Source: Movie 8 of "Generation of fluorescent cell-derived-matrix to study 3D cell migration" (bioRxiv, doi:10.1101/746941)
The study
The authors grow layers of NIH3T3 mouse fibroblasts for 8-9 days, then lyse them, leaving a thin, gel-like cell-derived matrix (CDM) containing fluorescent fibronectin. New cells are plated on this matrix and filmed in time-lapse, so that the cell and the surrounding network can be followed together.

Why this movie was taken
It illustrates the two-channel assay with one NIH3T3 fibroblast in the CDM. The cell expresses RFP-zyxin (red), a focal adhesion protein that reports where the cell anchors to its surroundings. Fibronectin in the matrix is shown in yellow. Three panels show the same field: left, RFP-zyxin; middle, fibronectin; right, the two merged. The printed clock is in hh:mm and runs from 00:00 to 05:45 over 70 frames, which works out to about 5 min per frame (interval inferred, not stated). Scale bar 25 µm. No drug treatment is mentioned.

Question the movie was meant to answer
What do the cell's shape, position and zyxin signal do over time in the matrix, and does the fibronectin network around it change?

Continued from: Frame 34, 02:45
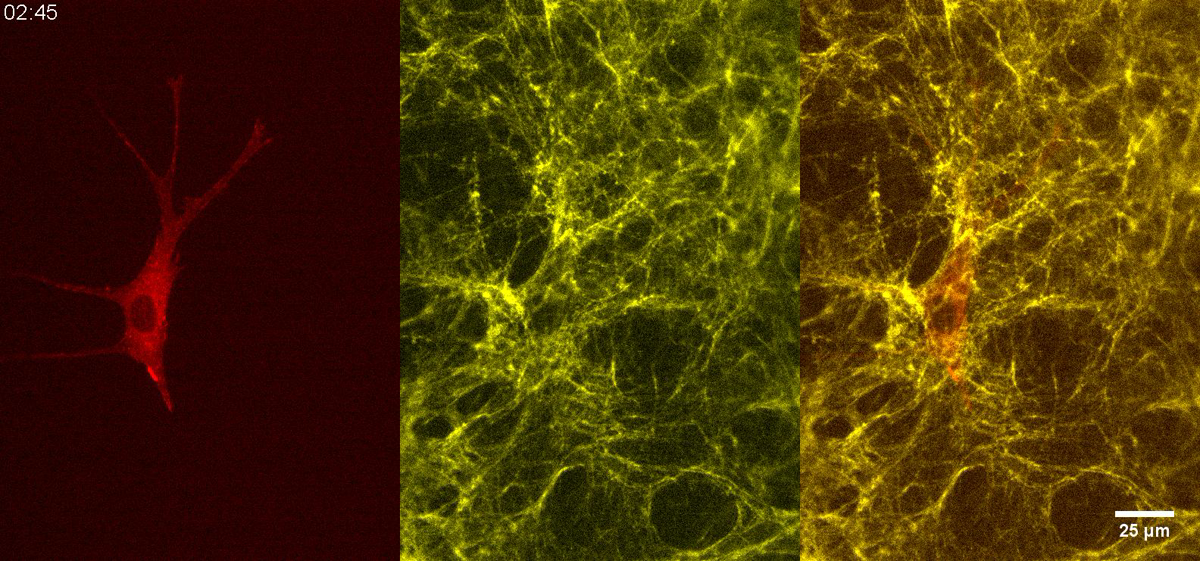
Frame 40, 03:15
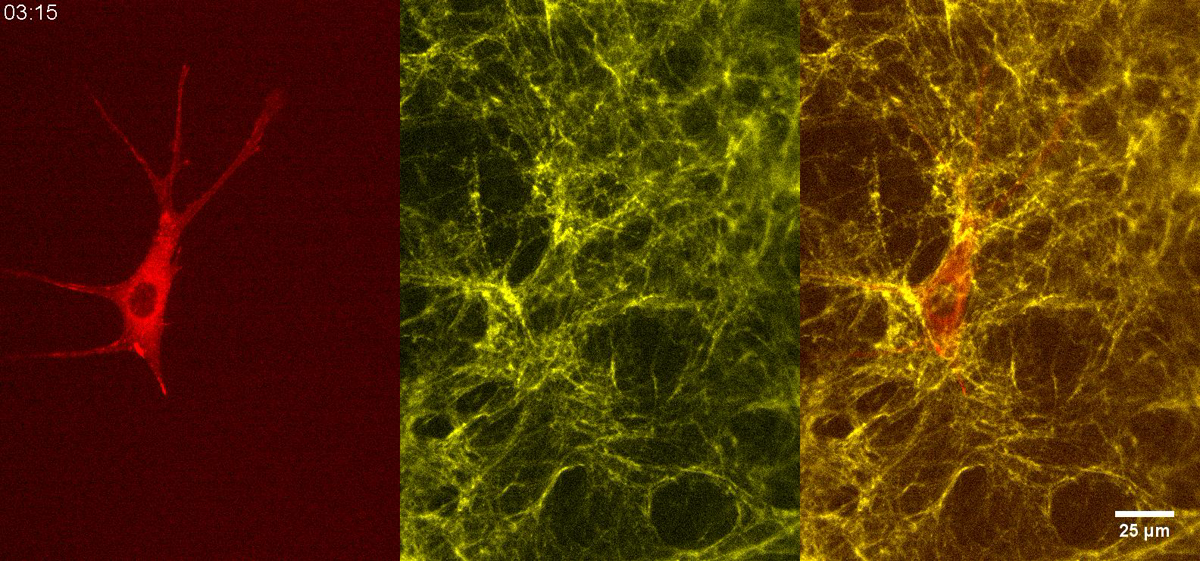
The fibroblast resumes forward movement after the stall, with its front extending and its whole rear following. The nucleus advances steadily by roughly 6 µm and the tail tip by about 7 µm, without an abrupt release. The outer front branch gains perhaps 12-14 µm, mostly after 02:55, and the middle branch about 6-7 µm, probably by actin assembly.

The rear zyxin streak travels roughly 10 µm, about twice as far as the nucleus, then slows beside the base of the lower side process. This strengthens the sliding-adhesion interpretation, since an accumulation carried with the body should keep pace with it.

Between the middle and outer branches, a knobbed protrusion arches across the fork and appears to close a loop by 03:05. The loop opens within 5 min, leaving a zyxin spot by the middle branch, so it was a brief probe. A flank spike beside the nucleus also comes and goes.

The fibronectin network keeps its layout, even along the streak's path, again favouring slip over visible fibre dragging.

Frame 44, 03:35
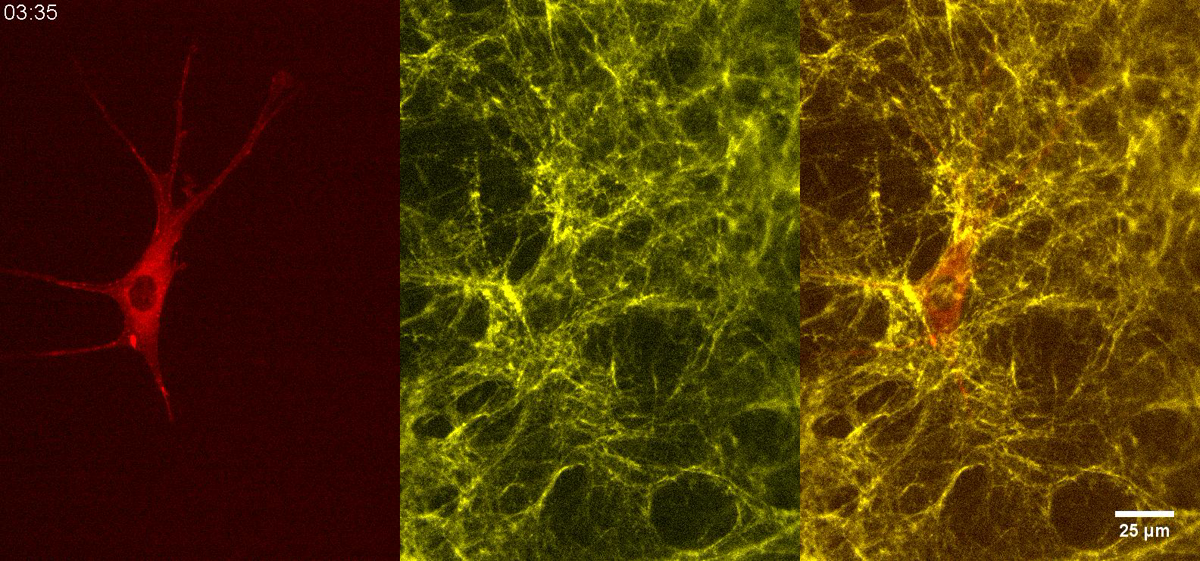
The fibroblast extends at both ends while its body only creeps forward. The inner and middle front branches gain roughly 9-13 µm and the outer branch about 7 µm, but the nucleus advances only 2-3 µm. Meanwhile the tail tip regrows by about 11 µm, slowly until 03:30 and then mostly in the last 5 min. A zyxin streak near the old tail tip stays almost in place as a slender tip extends past it, so this is new protrusion rather than stretching. Probably that adhesion holds the matrix while actin assembly pushes beyond it; whether this outlasts earlier rear probes remains to be seen.

The larger zyxin streak slows to near rest by 03:30, after shifting about 5 µm toward the base of the lower side process. That is only slightly more than the nuclear movement, so it adds little to the sliding-adhesion case.

A knobbed protrusion in the fork keeps changing shape, while a spike on the outer branch appears at 03:30 and is gone 5 min later. The fibronectin holds around the regrowing tail, but bundles beside the arm, near the upper side process, creep forward by about 1 µm.

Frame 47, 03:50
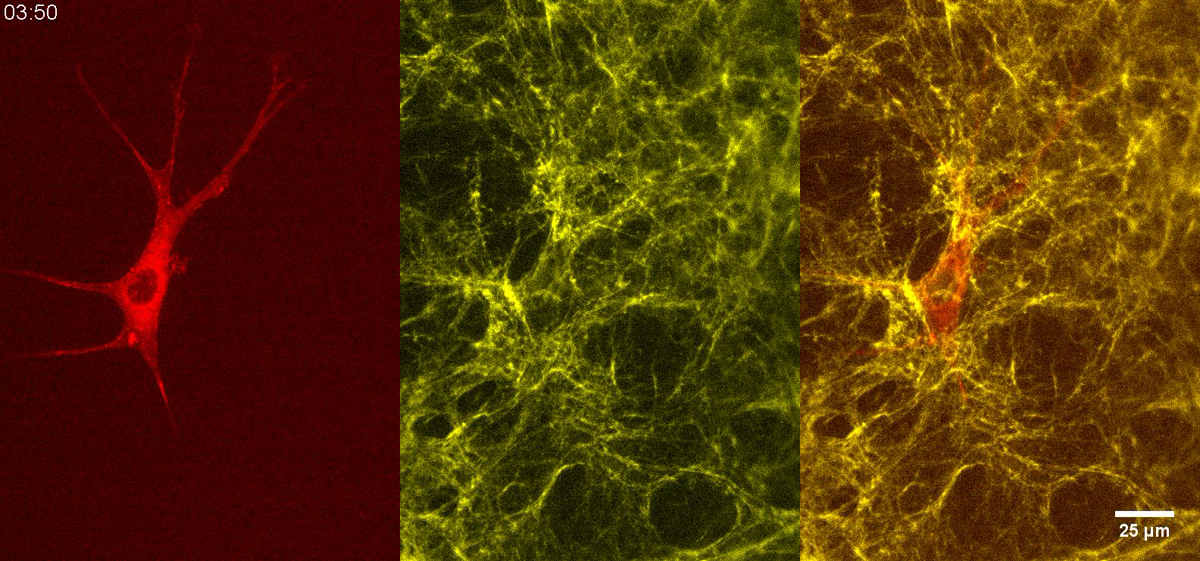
The fibroblast keeps exploring at both ends while its body only creeps: the nucleus shifts by about 3 µm. The outer branch swaps its rounded, ruffle-like end for several slender prongs; the rounded lobe is already narrower at 03:40, and the prongs reach roughly 8 µm further by 03:50. The middle branch gains about 6-8 µm, mostly by 03:45, while the inner branch holds. Probably actin assembly has shifted from broad ruffling to narrow probes.

The large rear zyxin streak now stays put within about 1-1.5 µm. If it is the adhesion that was sliding, it may have caught on the matrix or lost the tension moving it; zyxin brightness alone cannot separate these. The regrown tail adds a faint tip of roughly 8 µm by 03:40 and then gives a little back, while the zyxin streak in its shaft holds, so protrusion past that anchor continued before stalling.

The knobbed fork protrusion shrinks as swellings come and go along the outer shaft, and a lobed cluster rises from the flank beside the nucleus by 03:50. Fibronectin at the fork base shifts forward by about 1 µm, but stays put around the tail.

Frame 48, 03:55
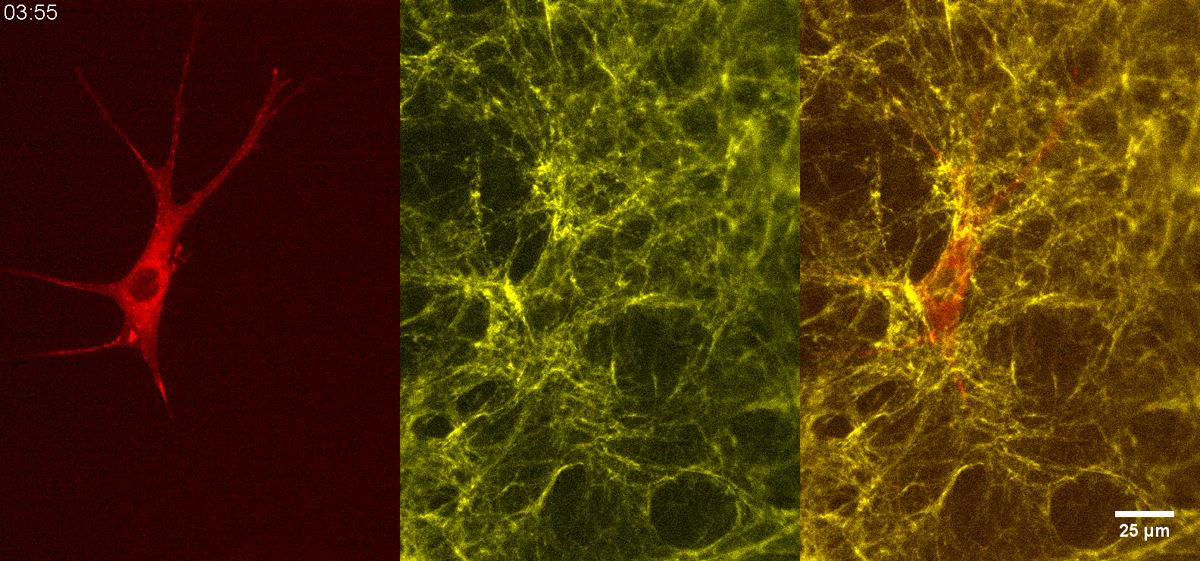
The fibroblast trims its newest probes while its body stays nearly still. The longest prong of the outer branch pulls back by roughly 5-6 µm and ends in a compact zyxin-rich knob. That could be a small adhesion forming under load or zyxin packed into a shrinking tip; whether it holds its place will help tell. The swelling near the base of the same branch disappears while the shaft beyond it looks fuller, so cytoplasm may have moved outward or a ruffle may have collapsed.

The middle branch also loses its side swellings, but keeps its reach. The lobed cluster beside the nucleus shrinks to short processes against the cell edge, another brief protrusion. The tail loses perhaps 5 µm of its faint tip, though dimmer imaging exaggerates this, and the zyxin streak in its shaft stays put, so that anchor probably survives. The nucleus and larger rear streak barely shift, and the fibronectin network keeps its layout.

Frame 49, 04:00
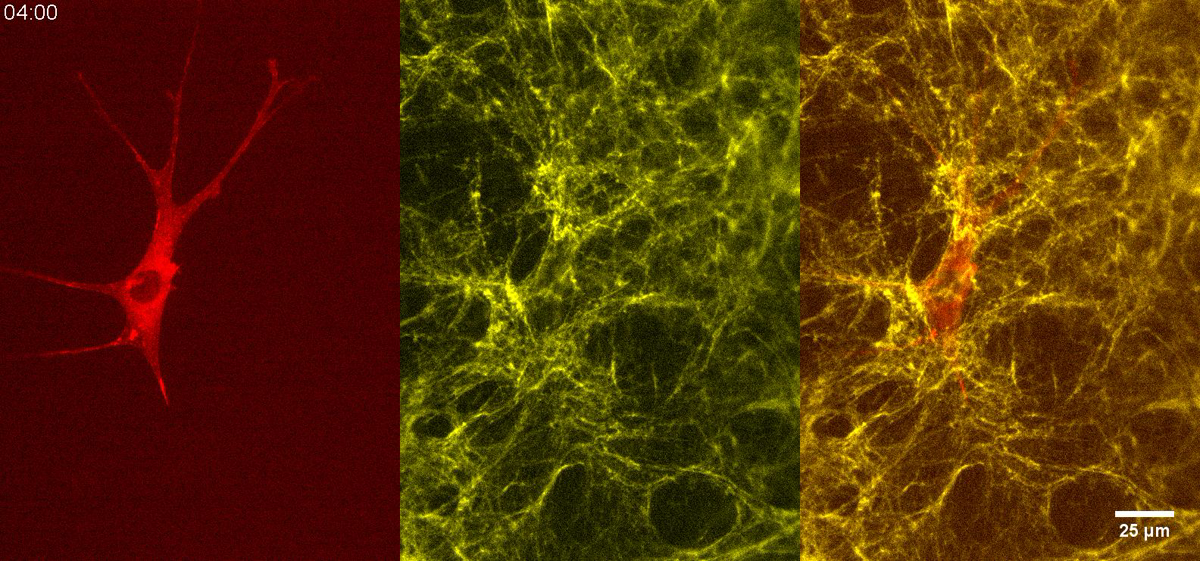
The fibroblast keeps reshaping its edges while its body stays stalled: the nucleus moves by no more than about 1 µm. The compact knob on the outer branch fails the test set last time. Rather than holding its place, it moves outward by roughly 3-4 µm and becomes a blunt, less concentrated lobe, so it was more likely zyxin packed into a mobile tip than a firm adhesion. A side lobe also swells near the base of this branch and a short spur becomes distinct on the middle branch, probably new local ruffling, though the brighter image helps faint parts show.

The processes beside the nucleus collapse into a bright bump at the cell edge. The tail loses about 5 µm more of its slender tip, back to near the zyxin streak in its shaft, which fits that adhesion still holding while the unsupported tip withdraws. The large rear streak stays put, and the fibronectin network shows no visible drag.

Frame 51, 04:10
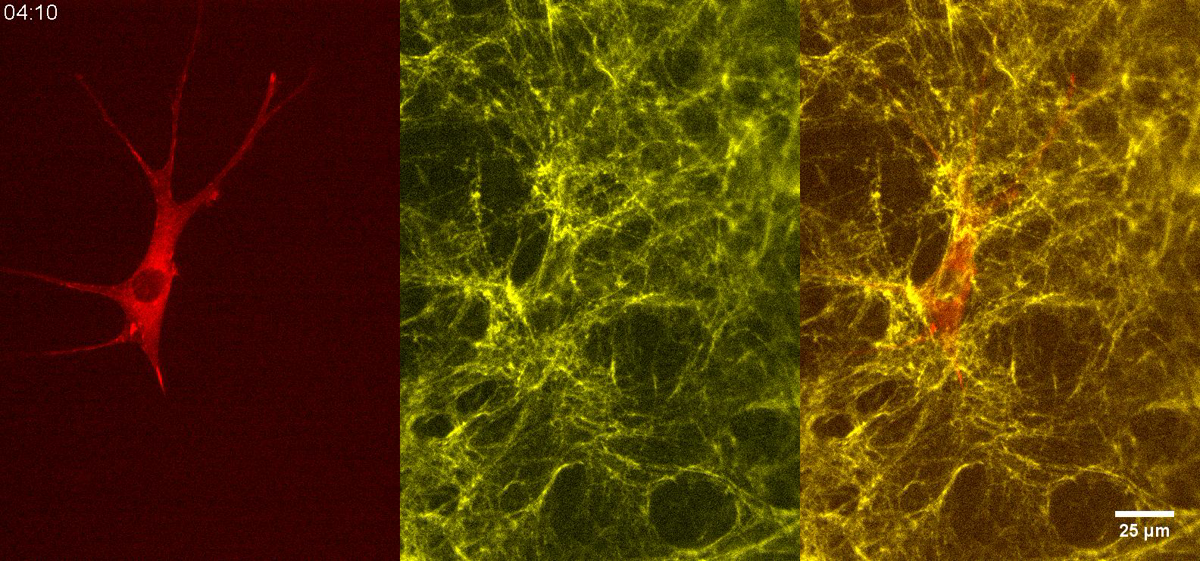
The fibroblast now loses some of its hold at the rear, but its body does not follow. The tail tip withdraws gradually by roughly 5 µm, and the zyxin streak in its shaft shifts forward with it. That anchor, stationary until now, has probably begun to slip under contraction, though zyxin carried by the shrinking tail would look similar. The large rear streak also creeps forward about 2-3 µm while the nucleus stays put, weakly suggesting renewed sliding.

At the front, the outer branch's blunt lobe draws back by about 6 µm, mostly in the first 5 min, and becomes a narrow, zyxin-rich tip. The earlier knob proved mobile, so brightness alone does not make this an anchor. Its neighbouring prong keeps its reach as the hazy extension between them disappears. The middle branch's spur collapses, and a zyxin streak stands out near the inner branch's base, a possible new loaded adhesion if it persists. Fibronectin beside the arm, near the upper side process, slips rearward by about 1 µm, the reverse of its earlier drift, perhaps recoiling as the rear grip weakens.

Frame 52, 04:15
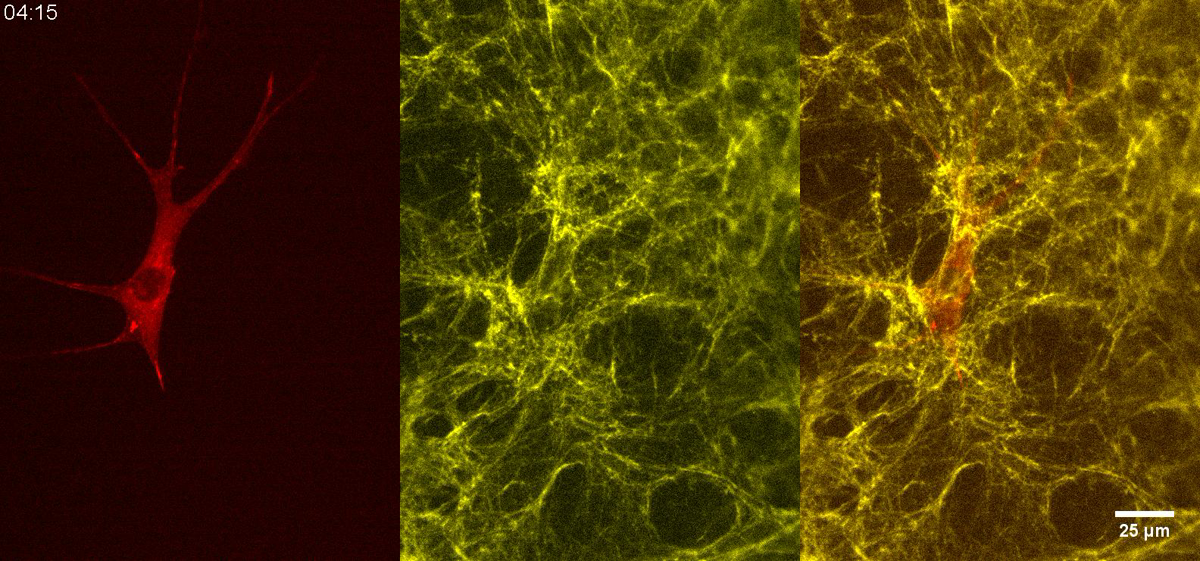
The fibroblast shifts its small side protrusions but still does not move its body, and the nucleus stays in place. The zyxin streak near the inner branch's base passes its first persistence test, staying within about 1 µm, which supports a front adhesion fixed to the matrix. It looks weaker, but the whole zyxin image is dimmer, so a loss of load cannot be inferred.

At the rear, the tail streak creeps forward by roughly 2-3 µm and the tip by about 2 µm, continuing the slow slip. Their nearly equal movement cannot separate a sliding adhesion from zyxin carried by the shortening tail. The larger rear streak shifts only about 1 µm, too little to confirm renewed sliding.

The lobe near the outer branch's base collapses, while a smaller swelling appears farther along the shaft and a short spur sprouts near the middle branch's base. These are probably local ruffles, though cytoplasm may have moved along the shaft. The fibronectin network shows no visible drag.

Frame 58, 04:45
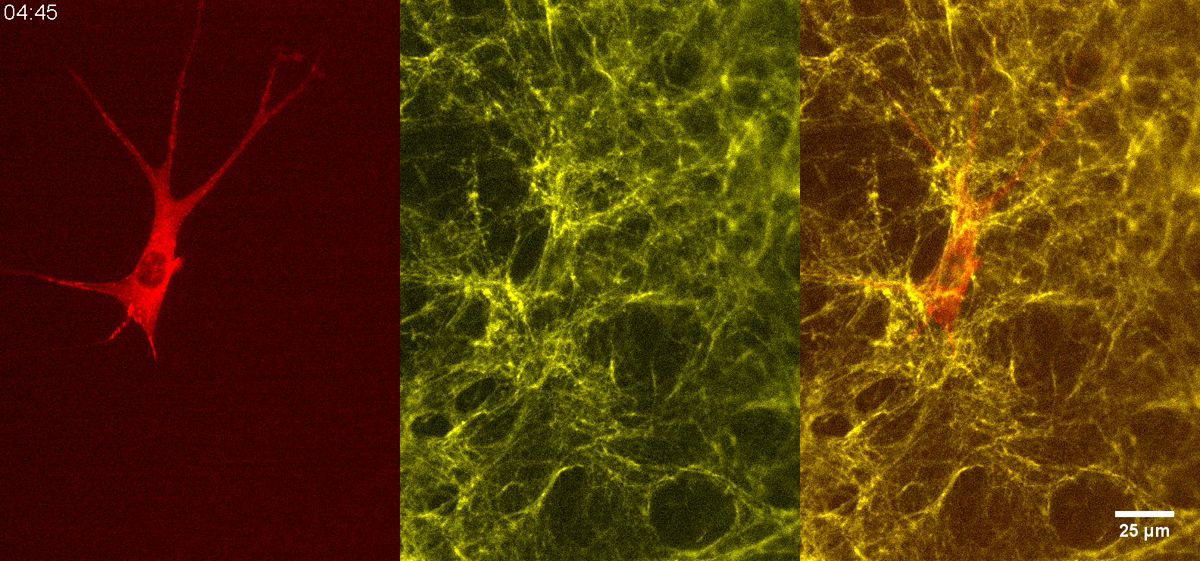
The fibroblast ends its stall as rear retraction turns into body movement. The tail tip withdraws by roughly 13 µm, fastest from 04:20 to 04:30, then holds. The nucleus stays put until 04:25, then advances about 6 µm, slowing toward the end. That order suggests the creeping tail grip was the brake: once it gave way, contraction could draw the body forward.

The large rear zyxin streak advances roughly 6-7 µm and breaks into several spots and short streaks. It now keeps pace with the nucleus, so sliding and carriage are again hard to separate. The lower side process shortens to a zyxin-spotted stub with a faint strand beyond.

A paddle-like protrusion beside the nucleus reaches about 15 µm by 04:30, narrows to a spike, then collapses to a bump, probably because it built no lasting grip. At the front, one outer prong gains perhaps 10 µm late and bends at its tip, while the streak near the inner branch's base held until about 04:35-04:40 and is then lost, so that anchor lasted roughly half an hour. Fibronectin alongside the body and arm shifts forward by about 2 µm as the nucleus advances, so the freed cell probably carries some of its matrix with it.

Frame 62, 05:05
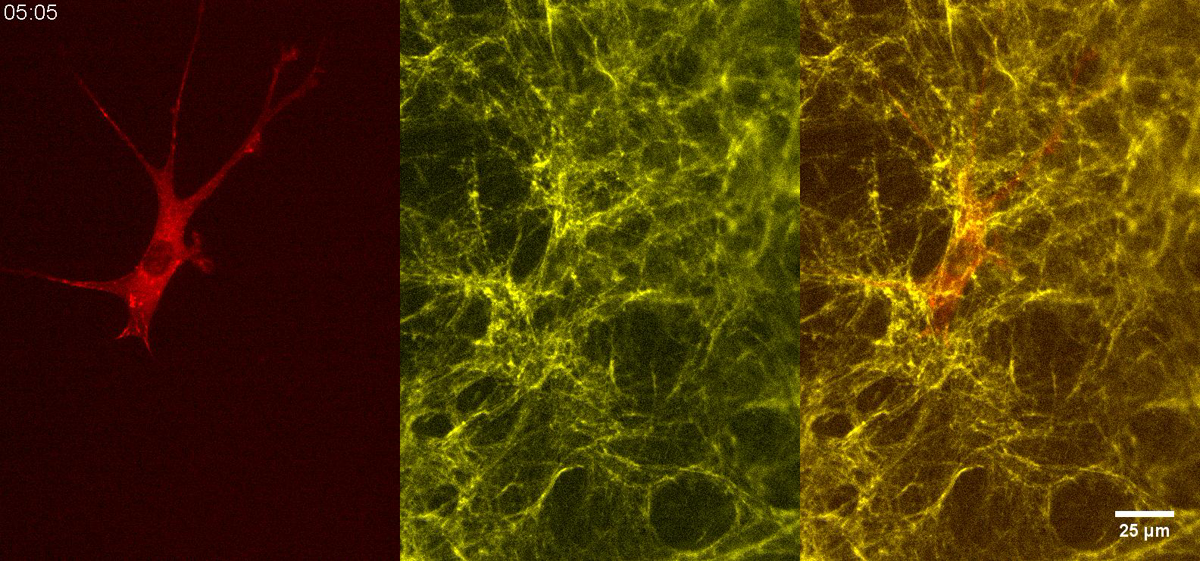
The fibroblast continues its forward step, then slows while its rear spreads its grip. The nucleus advances about 5 µm, more than half of it in the first 10 min. The tail first shortens by about 6 µm, briefly forms a ruffle-like lobe at 04:55, then regrows thin, zyxin-lined spikes. With the shortened lower side process, it now makes a blunt, multi-pronged rear, probably sharing load among several small adhesions. The rear zyxin spots advance broadly with the nucleus, so sliding and carriage stay inseparable.

The bump beside the nucleus grows into a two-lobed protrusion of about 15 µm by 04:55, narrows to spikes, then spreads again; repeated actin-driven ruffling without a firm grip would explain this. Swellings on the outer branch appear progressively closer to the body until 05:00, perhaps an inward-moving ruffle, before one reappears farther out. On the inner branch, a zyxin spot holds its place from 04:55, a better candidate front anchor than the lost basal streak. Fibronectin beside the body creeps by up to about 1 µm, less than during the faster step before.

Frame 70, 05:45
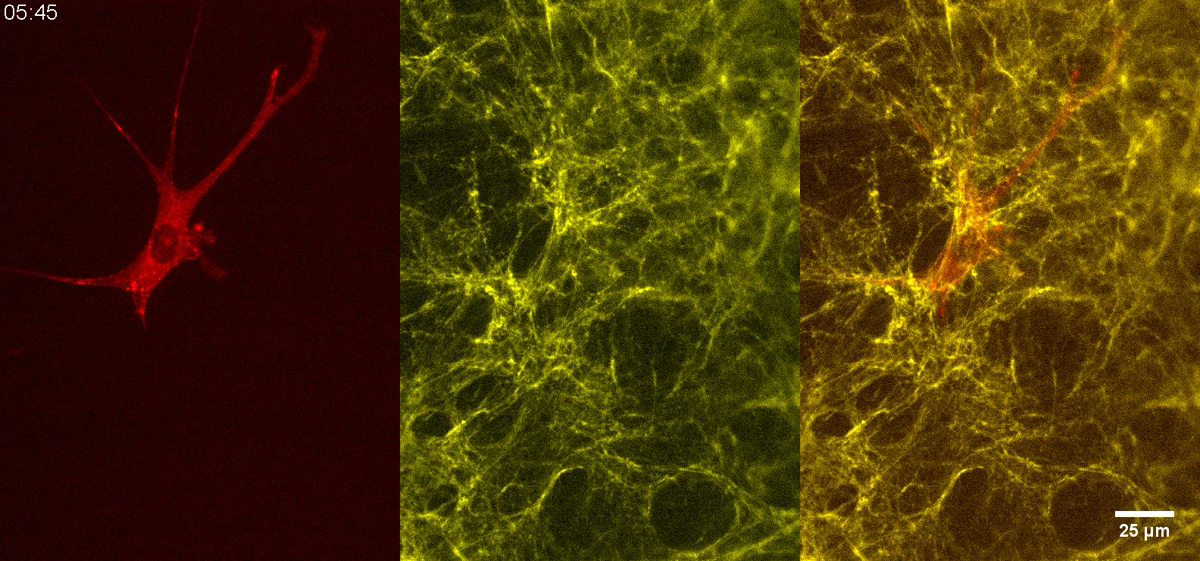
The fibroblast takes one last forward step, then loses traction in part of its front. The nucleus advances roughly 6 µm, mostly by 05:25, and nearly stops. The inner branch's zyxin spot holds until about 05:20, then slides roughly 8-9 µm toward the body as the faint tip withdraws. The fibres do not follow it back, so it was a temporary anchor that probably slipped under contraction; its failure may contribute to the stall.

At the rear, the prongs collapse into one taper. A slender tip regrows by 05:40 and withdraws, while the zyxin spots advance about 6 µm, continuing slightly after the nucleus slows.

The outer branch's prongs converge into a loop that opens at the end: one pulls back with a zyxin-rich tip, the other keeps its forward reach. Flank protrusions keep turning over without lasting grip.

Fibronectin at the fork base and beside the rear of the body shifts forward by nearly 2 µm. Such steps add up: by the end the matrix alongside the arm lies roughly 10-13 µm forward of its starting place, while that well behind the cell has moved about 1 µm. Throughout the film this cell moves by repeated rear release and front probing, and probably drags nearby matrix with it.

